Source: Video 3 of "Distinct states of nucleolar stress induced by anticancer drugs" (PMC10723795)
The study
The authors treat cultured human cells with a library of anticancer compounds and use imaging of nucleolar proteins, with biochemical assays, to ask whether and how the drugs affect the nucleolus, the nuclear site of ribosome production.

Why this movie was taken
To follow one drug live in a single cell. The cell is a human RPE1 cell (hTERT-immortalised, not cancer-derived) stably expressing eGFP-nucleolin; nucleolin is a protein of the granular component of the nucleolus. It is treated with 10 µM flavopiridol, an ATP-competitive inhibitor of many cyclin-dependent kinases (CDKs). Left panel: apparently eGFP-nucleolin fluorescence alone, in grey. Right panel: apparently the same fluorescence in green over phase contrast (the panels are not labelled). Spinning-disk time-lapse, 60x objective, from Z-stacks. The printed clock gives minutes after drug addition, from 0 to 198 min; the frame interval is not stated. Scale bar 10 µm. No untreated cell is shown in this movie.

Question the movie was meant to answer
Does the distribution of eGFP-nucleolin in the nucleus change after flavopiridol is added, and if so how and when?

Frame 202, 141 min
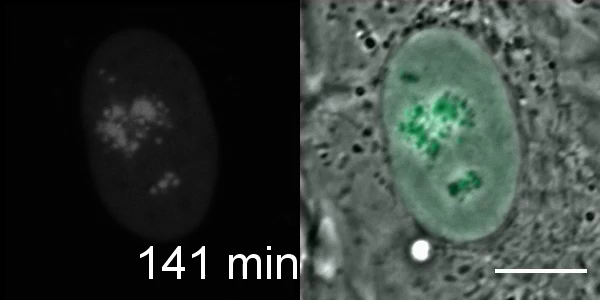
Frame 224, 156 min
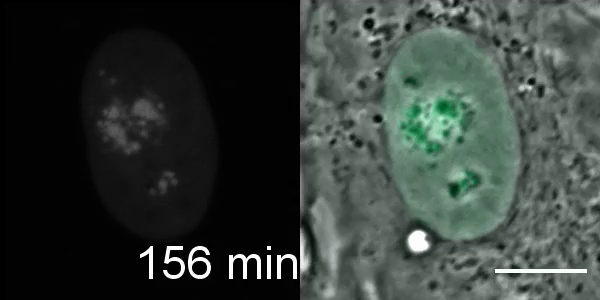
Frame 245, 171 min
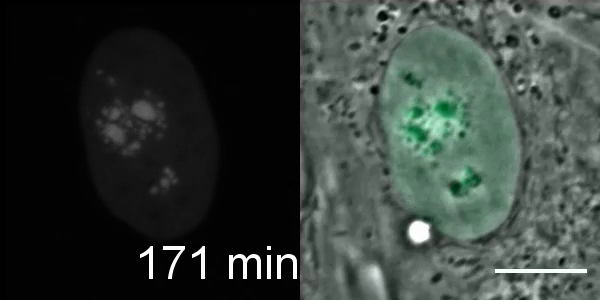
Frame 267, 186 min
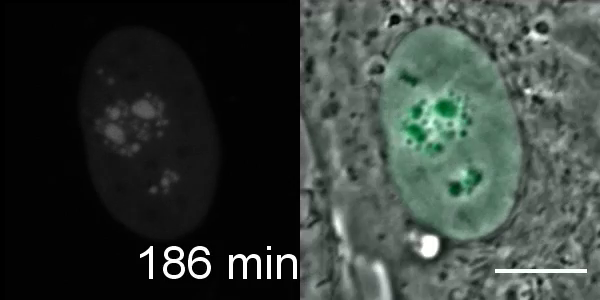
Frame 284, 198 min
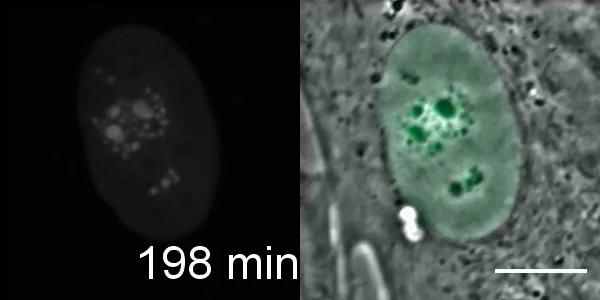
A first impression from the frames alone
The late nucleolus resolves into two kinds of body, a few large smooth cores and many small beads, which may be different nucleolar material. Seen: from about 135 to 147 min a few nucleolin-rich cores appear within the beaded field. They keep their positions and smooth into ovals, while many much smaller beads stay arranged around a pale interior to 198 min. The sizes look like two classes rather than a continuous range, and no bead is clearly seen fusing with a core. Known: in other work the CDK inhibitor DRB unravels nucleoli into necklaces of rDNA with fibrillar material, while granular material can separate as its own masses. Inference: the cores may be detached granular-component condensates and the beads may be rDNA units keeping a thin nucleolin coat. The late rounding would then be phase separation between parts of the nucleolus, not only relaxation of fragments. The cores also lie roughly where the original lobes were, so each may inherit one of the joined nucleolar territories.

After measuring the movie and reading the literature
Drug-treated nucleolus breaks into larger and smaller droplets
In the largest nucleolus of one drug-treated cell, three bigger smooth bodies form and stay in place among about 15 small beads, but the sizes do not reliably split into two classes, and the paper already draws nucleolar matrix droplets apart from ribosomal DNA.

A nucleolus holds rDNA and its transcription factors inside a granular matrix rich in nucleolin. Flavopiridol pulls these apart. Do the late bodies in this movie come in two kinds, made of different material?

The test the title needs came out against it. Over 22 images from 135 to 198 min, two size populations are clearly favoured in one or two, and one population fits as well or better in 12 to 14. Neither of two other flavopiridol movies with granular proteins shows a large class, nor does the lower nucleolus of this cell. Composition could not be tested here, because UBF is absent from this movie.

What is seen, in one nucleolus of one cell, is still real. The movie has 67 distinct images at 3 min spacing. Between 126 and 135 min three nucleolin-rich bodies consolidate from a granular field, then hold position and smooth into ovals of about 2.2, 2.0 and 1.6 um at 195 min, among smaller beads. They are dark in phase contrast as well. After 135 min they lose nucleolin while the beads keep theirs, so beads do not feed them on balance; single fusions were not tracked. All three lie within the original lobes, but so do about half or more of the beads. Small beads are about half as bright as cores, as blur of the same material would give; bodies of 1.2-1.5 um are dimmer than that model predicts.

The likeliest reading is that cores are granular droplets detached from the rDNA scaffold. Three fixed cells, one per CDK inhibitor, show nucleolin-rich round bodies without evident UBF beside UBF beads, and the paper's model draws such spheres. The UBF movie is mixed. Two isolated dark bodies stay UBF-poor in 9 of 10 and 10 of 10 frames. But 31 of 63 dark-body detections are UBF-poor against 37-49% of random places, and the largest body overlaps UBF in 10 of 10 frames. Projection may cause the overlap; that is untested. So I put this reading at about 0.6. That beads are nucleolin-coated rDNA is possible but mostly disfavoured by the fixed flavopiridol and dinaciclib cells.

The paper reports droplets in this movie, non-merging NPM1 globules and this same cell in a figure supplement. Granular fragmentation apart from UBF foci is known for DRB (PMC13743745). What is left is the timing and fixed position of three larger bodies in one nucleolus. Live imaging of nucleolin with UBF would decide their content.

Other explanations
A. Beads are rDNA/UBF units with a nucleolin coat, cores are free GC: about 0.18. For: UBF beads look white-pink in the fixed AZD4573 cell and partly in LY2857785; beads lie around a pale interior. Against: UBF beads look cyan, with little extra nucleolin, in the fixed flavopiridol and dinaciclib cells; NPM1 also forms small discrete droplets.
B. One continuous droplet population with the largest three picked out by eye: for sizes alone, now favoured, about 0.6. For: one population fits as well or better in 12-14 of 22 images; no large class in Videos 5 and 7. Against: clear gaps at 180 and 195 min.
C. Cores still hold rDNA/UBF, as compact unresolved nucleolus: about 0.2. For: the largest dark body in Video 4 overlaps UBF in 10 of 10 frames. Against: fixed cells.
D. Beads stacked by maximum projection: about 0.1; against, cores are also large smooth phase-dark bodies.
E. Coarsening fed by beads after 135 min: about 0.1; against, cores lose nucleolin.
F. Duplicate frames, bleaching, compression: under 0.05.
C and A differ on core content; B concerns sizes and can hold with either, so these do not sum to one.

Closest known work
PMC10723795 (source, opened): same cell. Same: droplets of GC protein, scaffold unfolded, no merging of NPM1 globules. Differs: does not remark on larger cores among beads.
PMC13743745 (opened at passages): nearest outside paper. DRB makes NPM1 and nucleolin segregate into broken beads of the 'nucleolar necklace' while UBF foci are unaffected; it cites Louvet et al. 2005 (not opened) for the GC fragmenting into smaller masses with FC-DFC units intact. Differs: U2OS, DRB, fixed at 1 h, no time course.
Other hits read as search openings only.
Left as new: only the time course of three larger bodies forming at 126-135 min and holding position in one nucleolus.

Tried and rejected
Two size classes over all 22 late images: came out against. UBF exclusion from phase-dark bodies against random places in the UBF field: not shown overall (31 of 63 against 37-49%). A few hand-picked isolated bodies at one frame had looked stronger. Bead brightness as a sign of different composition: blur explains small beads, not the 1.2-1.5 um bodies. Feeding of cores by beads after 135 min: against. Phase depth as a measure of composition: weak, cores nearly clipped to black. The first crop missed half the nucleolus. Segmentation in Videos 5 and 7 includes faint noise peaks, so only upper sizes are used. Figure files could not be split into channels, so fixed-cell readings are by eye.

